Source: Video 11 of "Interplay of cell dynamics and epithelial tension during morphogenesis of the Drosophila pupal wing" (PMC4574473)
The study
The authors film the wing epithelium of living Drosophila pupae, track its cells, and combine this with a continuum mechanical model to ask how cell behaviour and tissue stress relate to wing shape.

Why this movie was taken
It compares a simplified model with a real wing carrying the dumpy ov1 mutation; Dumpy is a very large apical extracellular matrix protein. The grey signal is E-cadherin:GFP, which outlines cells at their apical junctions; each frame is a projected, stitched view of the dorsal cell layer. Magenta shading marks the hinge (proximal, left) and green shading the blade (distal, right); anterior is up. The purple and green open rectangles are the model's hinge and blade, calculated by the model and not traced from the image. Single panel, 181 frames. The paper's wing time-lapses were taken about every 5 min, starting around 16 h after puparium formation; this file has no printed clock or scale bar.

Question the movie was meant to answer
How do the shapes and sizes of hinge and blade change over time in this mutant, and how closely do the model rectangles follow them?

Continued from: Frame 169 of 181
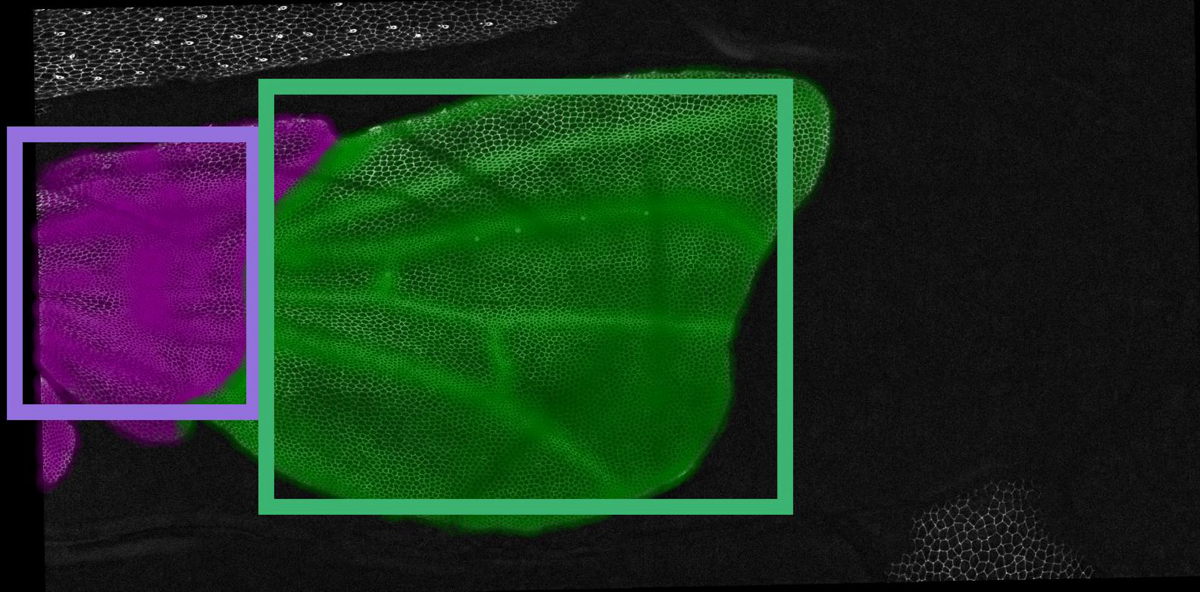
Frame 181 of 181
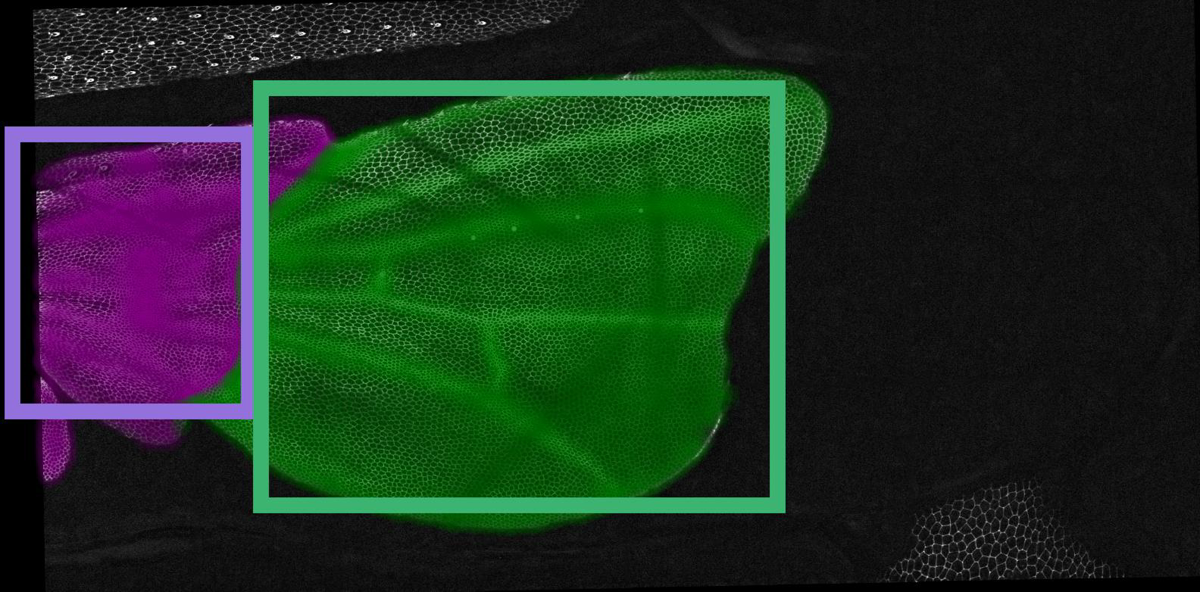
The hinge is still drawing the blade proximally at the end of the recording, but it is winding down: both the blade's speed and the rate at which hinge cells draw together have fallen well below those of the previous interval. Sensory organs, anterior tip and posterior-distal margin shift by similar small amounts and the organs nearly keep their spacing, so the blade moves essentially as a unit. The slight proximal lengthening suggested last time gains no clear support. The concavity at the vein end persists, while bright junctional signal flickers between sites along the posterior lobe. That fits marginal cells tilting or folding into the projection better than a progressive E-cadherin change.

Across the movie, the blade shortened mainly early while its distal end broadened, then translated with little further length change while its proximal part narrowed. Its projected area fell by about a quarter, leaving a broad, obliquely truncated wing. This is what weak distal anchorage should produce: hinge contraction displaces the tissue rather than stretching it, while vein patterning continues. The model captures the overall shift, early shortening and loss of area, but its distal edge again moves slightly farther than the tip, and two rectangles cannot represent uneven resistance along the margin.

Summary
The pupal wing is a junction-linked epithelium. In wild type, its contracting hinge pulls on a blade held distally through Dumpy-containing matrix, so the blade becomes longer and narrower. In *dumpy ov1* that anchorage is weak, and hinge pull mainly displaces the blade. By the clock on the study's other videos of this same wing, the movie runs from about 17.6 to 35 h after puparium formation, about 5.9 min per frame. The main shortening runs to about frame 83 (~26 h). The distal margin retracts, the sensory organ row compacts by about 18%, the blade's end broadens and squares off, and the hinge contracts along both axes. Scattered enlarged, rounded cells suggest divisions until about frame 68 (~24 h), when the study's division map for this wing also fades. Thereafter the blade travels proximally with little further compaction, at a pace that falls continuously, while its proximal part narrows by several percent. Its central and posterior margin has retracted farther than its anterior corner, leaving an oblique, indented end, while veins and crossveins sharpen. Shadows of the overlying cuticle stay fixed throughout, so this is not drift. Weak, uneven anchorage explains the pattern well, but neither matrix attachments nor tension is visible here, so that cause is inferred.

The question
The movie answers it largely. The real blade loses about 18% of its projected area by frame 83 and 24% by the end; it shortens mostly before frame 83, then narrows modestly, mainly proximally. The hinge becomes narrower and shorter. Tissue leaving the field hides its full length and area, but the cells that stay in view keep drawing together until contraction fades at the end. The model's blade loses about 15% in length, 11% in width and so 24% in area, and its hinge about a third and a quarter. Its blade area lags the real loss by up to 4 percentage points mid-movie (frame 83) and converges later. By frames 146 and 181 it stops short of the anterior tip and overshoots the central and posterior margin, and it misses the early broadening of the distal end. The fit is therefore good for overall dimensions but not outline. In the study's wild-type counterpart the model hinge shrinks comparably, by 27% and 36%, yet the blade lengthens by 20% and narrows by 16%, so the difference lies mainly in how the blade responds.

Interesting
1. The anterior tip lags while the margin posterior to it retracts, and a lasting concavity forms near a longitudinal vein's end (frames 54, 146, 181). Adult oblique wings carry an indentation between the third and fourth longitudinal veins (PMC8520396). In the study's wild-type wing with its distal matrix cut, the blade also pulls away but stays rounded, so retraction needs only lost anchorage while obliqueness needs something uneven. Residual attachment may be strongest anteriorly, or vein tissue may pull inward. Cutting the marginal matrix region by region, imaging tagged Dumpy, and repeating the cuts in vein-deficient wings would separate these.

2. Longitudinal veins and a posterior crossvein refine within a short, misshapen blade (frames 83–181). Vein patterning may tolerate loss of normal tissue elongation. I am fairly confident about refinement, less about normal timing. Compare vein markers and BMP-signalling reporters with age-matched wild type.

3. Neighbouring tissues develop on their own schedule. In the anterior tissue, probably a leg, scattered bright spots become larger and ring-like (frames 54–181), perhaps maturing bristle organs, while the whole tissue moves proximally. Beyond the posterior-distal margin, a nest of small cells spreads as huge neighbouring cells vanish (frames 1–83), probably abdominal histoblasts replacing larval epidermis (PMC3314956). Sensory-lineage and histoblast markers would test both.

